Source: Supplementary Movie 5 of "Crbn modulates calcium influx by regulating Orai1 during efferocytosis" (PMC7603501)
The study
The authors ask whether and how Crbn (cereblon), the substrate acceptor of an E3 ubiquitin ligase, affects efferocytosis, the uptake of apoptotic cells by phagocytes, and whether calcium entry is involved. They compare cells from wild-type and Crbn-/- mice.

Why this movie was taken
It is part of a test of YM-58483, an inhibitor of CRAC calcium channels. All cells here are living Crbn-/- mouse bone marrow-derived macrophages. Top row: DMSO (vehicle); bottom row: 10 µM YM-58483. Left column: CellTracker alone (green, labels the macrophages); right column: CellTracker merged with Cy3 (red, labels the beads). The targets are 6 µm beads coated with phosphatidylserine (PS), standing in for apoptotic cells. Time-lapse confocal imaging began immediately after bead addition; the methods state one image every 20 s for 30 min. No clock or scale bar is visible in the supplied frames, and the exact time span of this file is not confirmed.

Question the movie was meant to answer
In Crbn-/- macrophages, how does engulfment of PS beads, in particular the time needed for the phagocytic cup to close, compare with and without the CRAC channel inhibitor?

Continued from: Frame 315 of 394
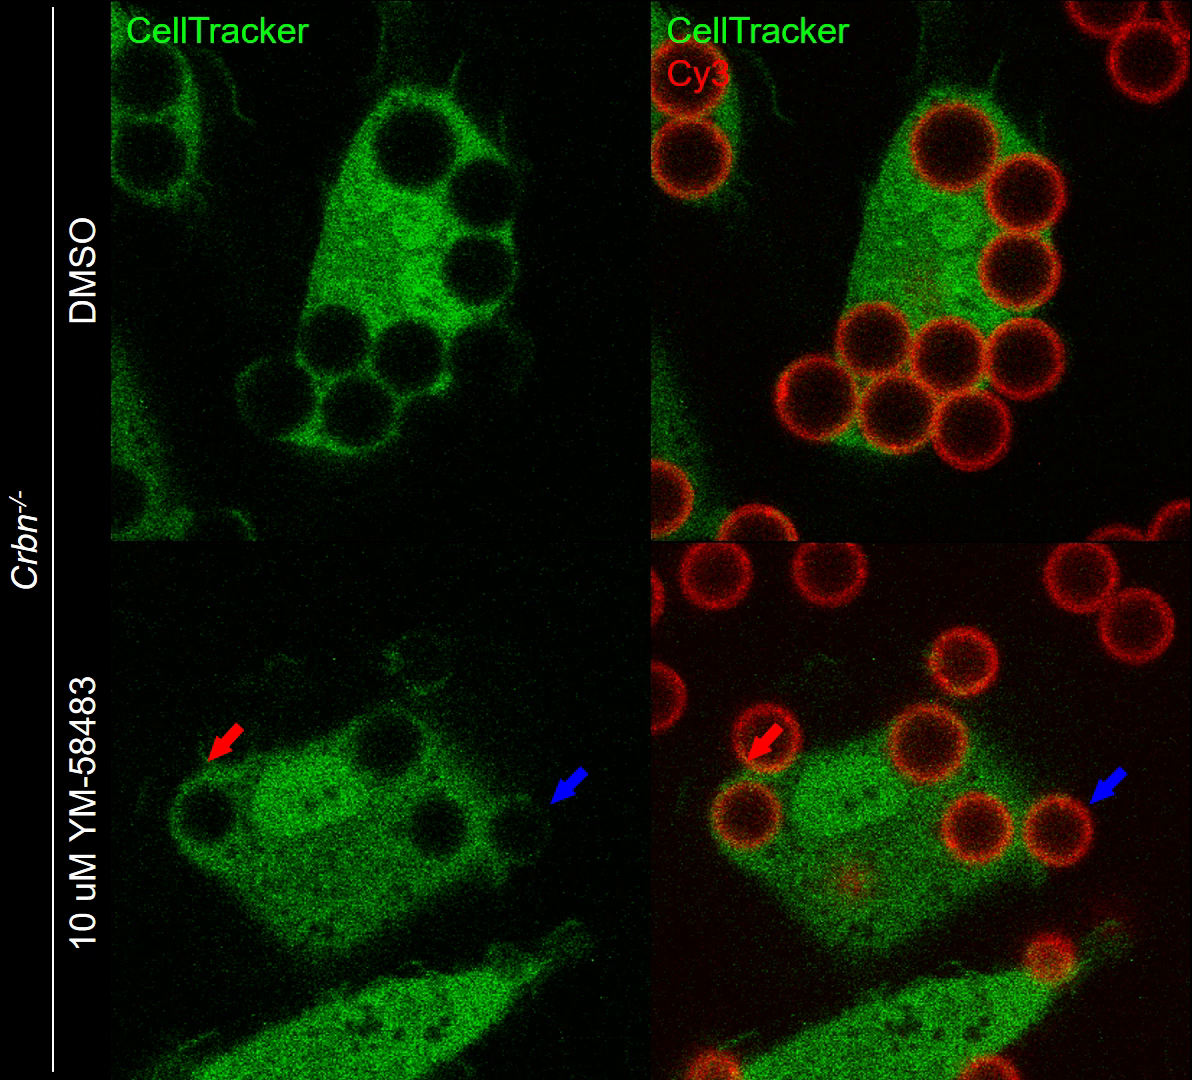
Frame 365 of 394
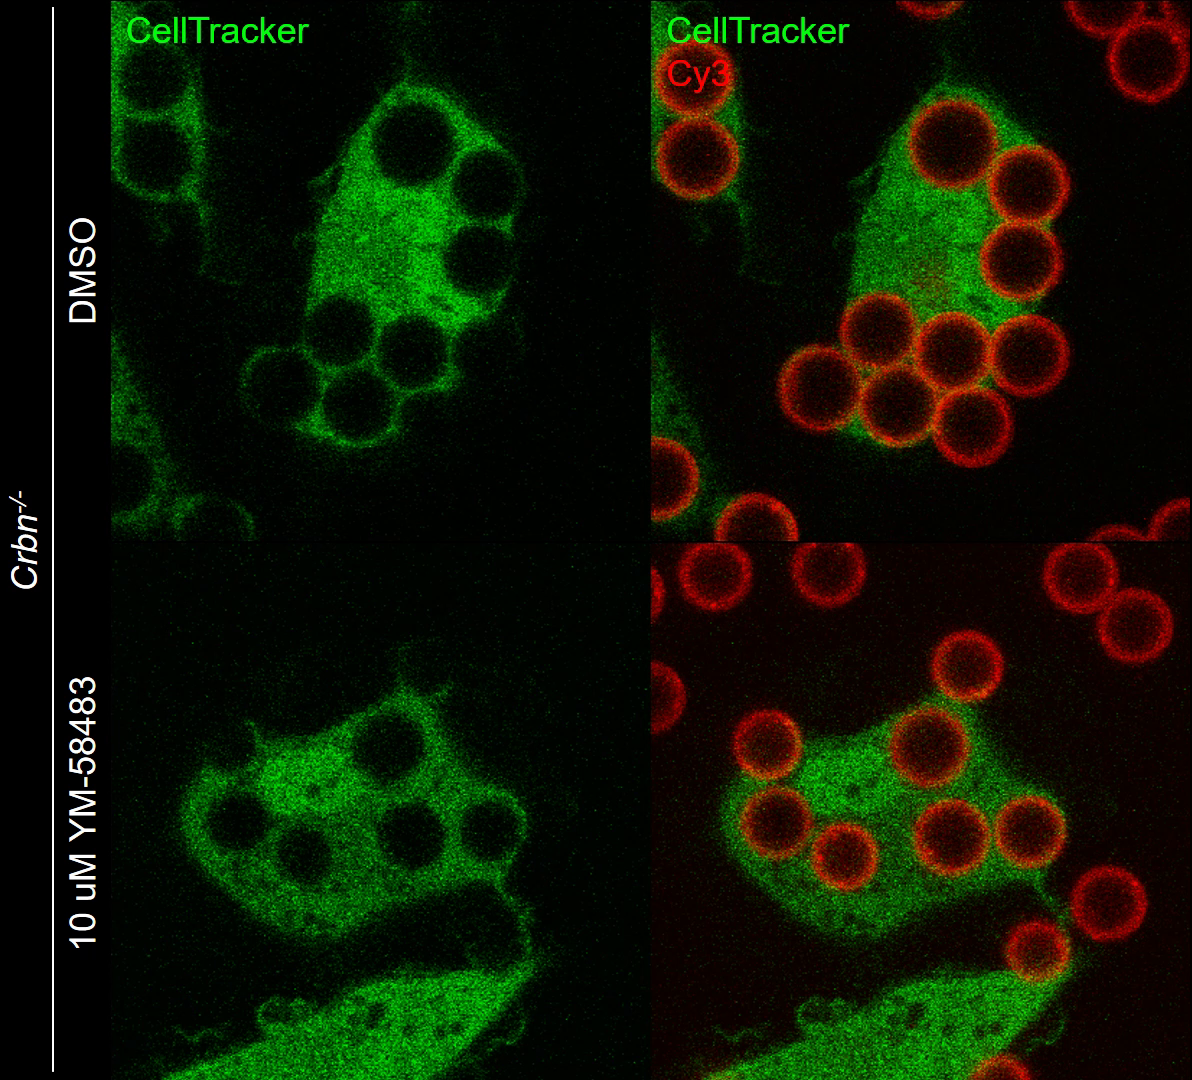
The inhibited macrophage is finishing its last marked cups, so CRAC inhibition seems to slow closure rather than prevent it. The left bead loses its arrow early, after about 14 min, and moves inward as cytoplasm thickens outside it. The captured right-flank bead stalls with a faint rim, then gains a continuous CellTracker band within about 2 min as its arrow goes, about 12 min after marking began, probably as actin-driven lips finally meet; fusion is unseen. In this pair of cells, cups stayed marked for about 6 to 14 min with the inhibitor and about 3 to 6 min in DMSO; even the quickest inhibited cup only matched the slowest DMSO one. These spans are the authors' scoring, not visible fusion.

The blurred Cy3 patch sharpens into a ring within a CellTracker void while free beads keep their size, confirming a bead moving into the plane. The cell may have carried it there after engulfment at another depth. Another bead settles into a shallow notch at the upper left margin, and a thin strand now links the cell to its neighbour.

In DMSO, engulfed beads stay embedded, while the upper tethered bead's faint loop fades again.

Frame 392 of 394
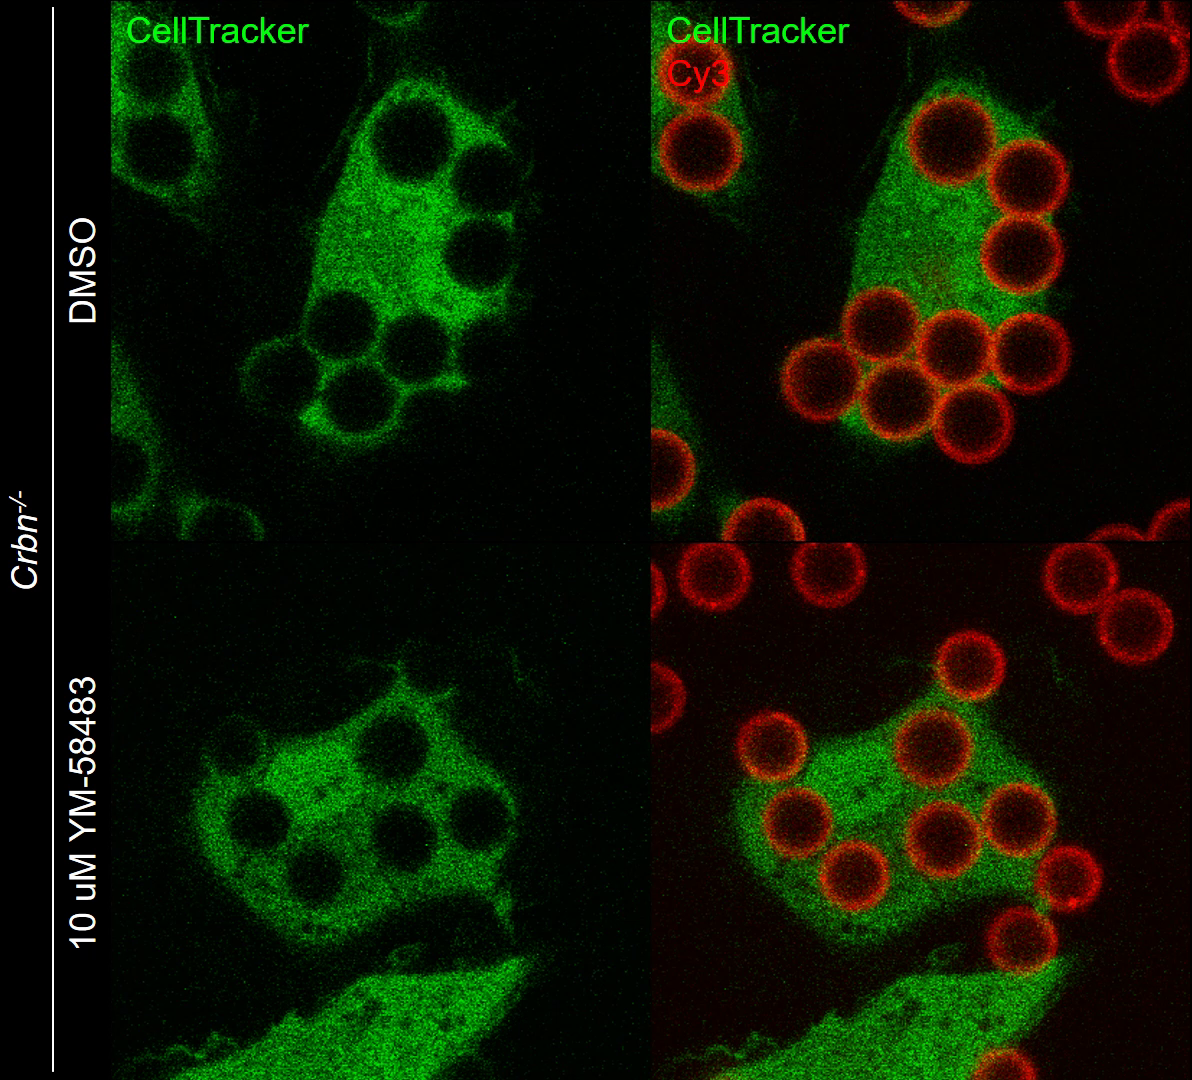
The inhibited macrophage is now moving an engulfed bead and still recruiting new ones. The left bead, whose arrow disappeared earlier, shrinks to a blurred disc while cytoplasm fills in around it, then returns quickly as a full ring in a clear void. Its neighbours keep their size, so the phagosome probably moved in depth, perhaps pushed by cortical or microtubule forces; this fits internalisation without proving the cup sealed. The strand toward the neighbouring macrophage shortens to a short bridge, and a free bead beside it is drawn in by about one bead diameter to lie against the flank, while the bead held at the neighbour's edge follows part of the way, as if both were pulled by actomyosin retraction. The bead in the upper-left notch gains a faint CellTracker rim, an early cup.

In DMSO, engulfed beads stay embedded while fine ruffles briefly extend near the upper end; the tethered flank beads remain largely bare outside.

Both cells thus end loaded with beads. In this pair, each marked cup in the inhibited cell took at least as long as the slowest DMSO cup, so CRAC inhibition appears to delay closure without preventing uptake, but two cells cannot establish the general effect.

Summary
Macrophages recognise PS on beads, and receptor signalling probably drives actin-rich membrane around each one before the cup lips meet and the bead is drawn inward. The file holds 87 distinct images at even steps, which fits the stated 20 s interval and spans about 29 min: frame 83 is about 6 min, 142 about 10, 265 about 19 and 392 about 29.

The DMSO macrophage ruffled and touched beads at the start, formed several cups in parallel by frame 83, and had beads embedded along its upper flank by frame 142. It then ruffled less, ending with about seven beads in cytoplasmic voids in this plane and two tethered but largely bare.

The YM-58483 macrophage also ruffled from the start, but showed contacts without clear voids through frame 142. It captured a free bead by frame 165, wrapped one bead by frame 215 and another by about 243, and finished its remaining marked cups by about 350. It ended with five clearly embedded beads and more at its margin. Sealing was never directly visible.

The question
The movie answers this for one pair of cells. Crbn-/- macrophages still engulf PS beads with CRAC channels inhibited, but more slowly. In later work from the same group, the scored time runs from cup formation to the bead being surrounded and pulled in (PMC10313764); if the arrows mark that time here, the five DMSO cups took about 3.1, 4.0, 4.1, 4.9 and 6.3 min, and the four YM-58483 cups about 6.4, 8.6, 11.9 and 14.1 min. The averages are about 4.5 and 10 min, and the quickest inhibited cup only matched the slowest DMSO cup. The CellTracker rims agree in order: DMSO upper-flank rims were complete by frame 124, whereas the left and captured beads in the inhibited cell gained continuous bands only around frames 300 and 345. In the companion wild-type movie, arrows lasted about 3 to 4 min in DMSO and about 9 and 11 min with YM-58483, a third still being marked at the end, so the delay is not peculiar to Crbn loss. One cell per condition here, off-equator beads, unseen fusion and the authors' own scoring limit the comparison.

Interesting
First, the inhibited cell's captured bead was held by faint membrane for over 10 min, then gained a continuous rim within about 2 min (frames 165–356). A late closure step may be rate-limiting while capture is spared. This fits work in which chelating macrophage calcium left bead binding intact but prolonged F-actin around the bead and weakened the myosin activation needed for closure (PMC10313764). Confidence is moderate to low, because bead depth changed and some inhibited beads also waited minutes between first contact and a recognisable cup. Fast z-stacks with actin, myosin and near-membrane calcium reporters, plus an outside-accessibility stain, would test it.

Second, two beads stayed tethered to the DMSO cell but largely bare while others were embedded (frames 165–392), one of them after first touching the lower-margin ruffle by frame 61. The cell sent slender arms along the other but they faded. The loaded cell may lack spare membrane or actin, or these beads may carry less PS. That they stayed bare in this plane is fairly certain; the cause is not. Varying bead load, measuring membrane tension and quantifying PS per bead would separate these.

Third, embedded beads left or entered the plane while neighbours stayed in focus: in DMSO one left and another appeared (frames 188–265), and in YM-58483 one left and returned (365–392). This could be phagosome transport or cell-shape change. Movement in depth is likely, its mechanism unknown. Volumetric tracking with microtubule or myosin inhibitors would test it.

